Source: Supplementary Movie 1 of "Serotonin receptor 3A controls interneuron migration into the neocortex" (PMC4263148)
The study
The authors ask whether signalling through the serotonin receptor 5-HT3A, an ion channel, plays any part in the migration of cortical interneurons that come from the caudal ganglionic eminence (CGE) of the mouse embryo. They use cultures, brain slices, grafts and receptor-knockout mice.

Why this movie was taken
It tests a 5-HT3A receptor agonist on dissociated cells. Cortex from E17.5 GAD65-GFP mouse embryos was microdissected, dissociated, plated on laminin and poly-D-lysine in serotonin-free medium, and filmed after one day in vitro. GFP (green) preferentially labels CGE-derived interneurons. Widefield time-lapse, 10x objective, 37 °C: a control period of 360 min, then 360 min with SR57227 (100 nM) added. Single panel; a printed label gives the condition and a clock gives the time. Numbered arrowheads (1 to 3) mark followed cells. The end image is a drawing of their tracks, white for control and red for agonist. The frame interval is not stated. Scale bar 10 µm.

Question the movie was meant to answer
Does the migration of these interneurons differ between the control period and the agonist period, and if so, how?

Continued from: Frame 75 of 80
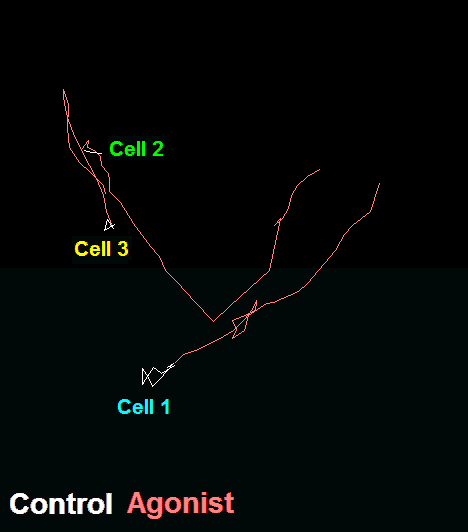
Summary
These young interneurons move in steps: a leading process explores and grips, then the soma is pulled forward if the front holds and the rear yields. Without agonist (0–6 h), the numbered cells mostly rebuilt processes and reversed polarity. Cell 1 made its clearest step, about 6 µm, at 5 h 20–5 h 40, and cell 3 replaced a long process with one at its opposite pole by 4 h 50 without travelling. An unnumbered cell nevertheless jumped about 13 µm shortly after 1 h.

With SR57227 from 6 h 10, cell 3 stepped by 6 h 40 and cell 1 then ran forward until 7 h 20. Cell 1 slipped, stepped again, recoiled at 8 h 10–8 h 30 and stayed tethered until about 10 h 10; it crept about 10 µm after 10 h 30, then ran about 48 µm from 11 h 20. Cell 2 started at about 8 h 20 and made three large steps between 8 h 40 and 9 h 50, passing cell 1. A dim, unnumbered neighbour slid past cell 1 in the opposite direction by 11 h 40. Opened 5-HT3A channels could strengthen traction through calcium, but neither channel activity nor calcium was measured.

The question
Yes: migration differs. In agonist, the followed cells travelled farther, in larger steps and longer runs, but with pauses and reversals. The drawn tracks (frame 75) show control wandering within about 3–12 µm, against agonist displacements of about 83 µm for cell 1 and 70 µm for cell 2; cell 3 went about 45 µm out and returned. Frames 1–36 show the baseline, and 44, 54–60 and 70–74 the main runs.

The movie answers the descriptive question clearly for these cells, but the causal one only partly. There are three cells, a fixed order, no vehicle control or receptor block, uncertain identities in the cluster, and some untracked motility in control. In the paper's companion E14.5 sequence, on the same schedule, two of three drawn tracks do not lengthen in agonist; that argues somewhat against handling or time alone, but those cells are younger.

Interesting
1. Process growth and somal travel are separable. In control, processes grew tens of µm while somata stayed put. Agonist may improve their coupling more than outgrowth itself. Separation: confident; agonist's role: tentative. Test with labelled centrosomes, nuclei and myosin, plus calcium imaging.

2. Rear anchorage may limit travel. Cell 1's trailing tip stayed fixed as its soma recoiled about 9 µm, and forward travel resumed after release. This is fairly convincing in one cell; a process later trailing behind its final run may be its own or the dim neighbour's, so whether release is always needed is open. Test by laser-cutting trailing processes or varying laminin density, with and without agonist.

3. Responses were staggered: cell 3 stepped within 30 minutes, cell 2 after about two hours, and cell 1's longest run came over five hours after addition, while cell 3's soma stayed still. Slow downstream signalling, different receptor levels, local contacts or maturation could explain this. Confidence in the cause is low. Test brief pulses and washout, vehicle-timed controls and receptor-null cells, with receptor staining afterwards.

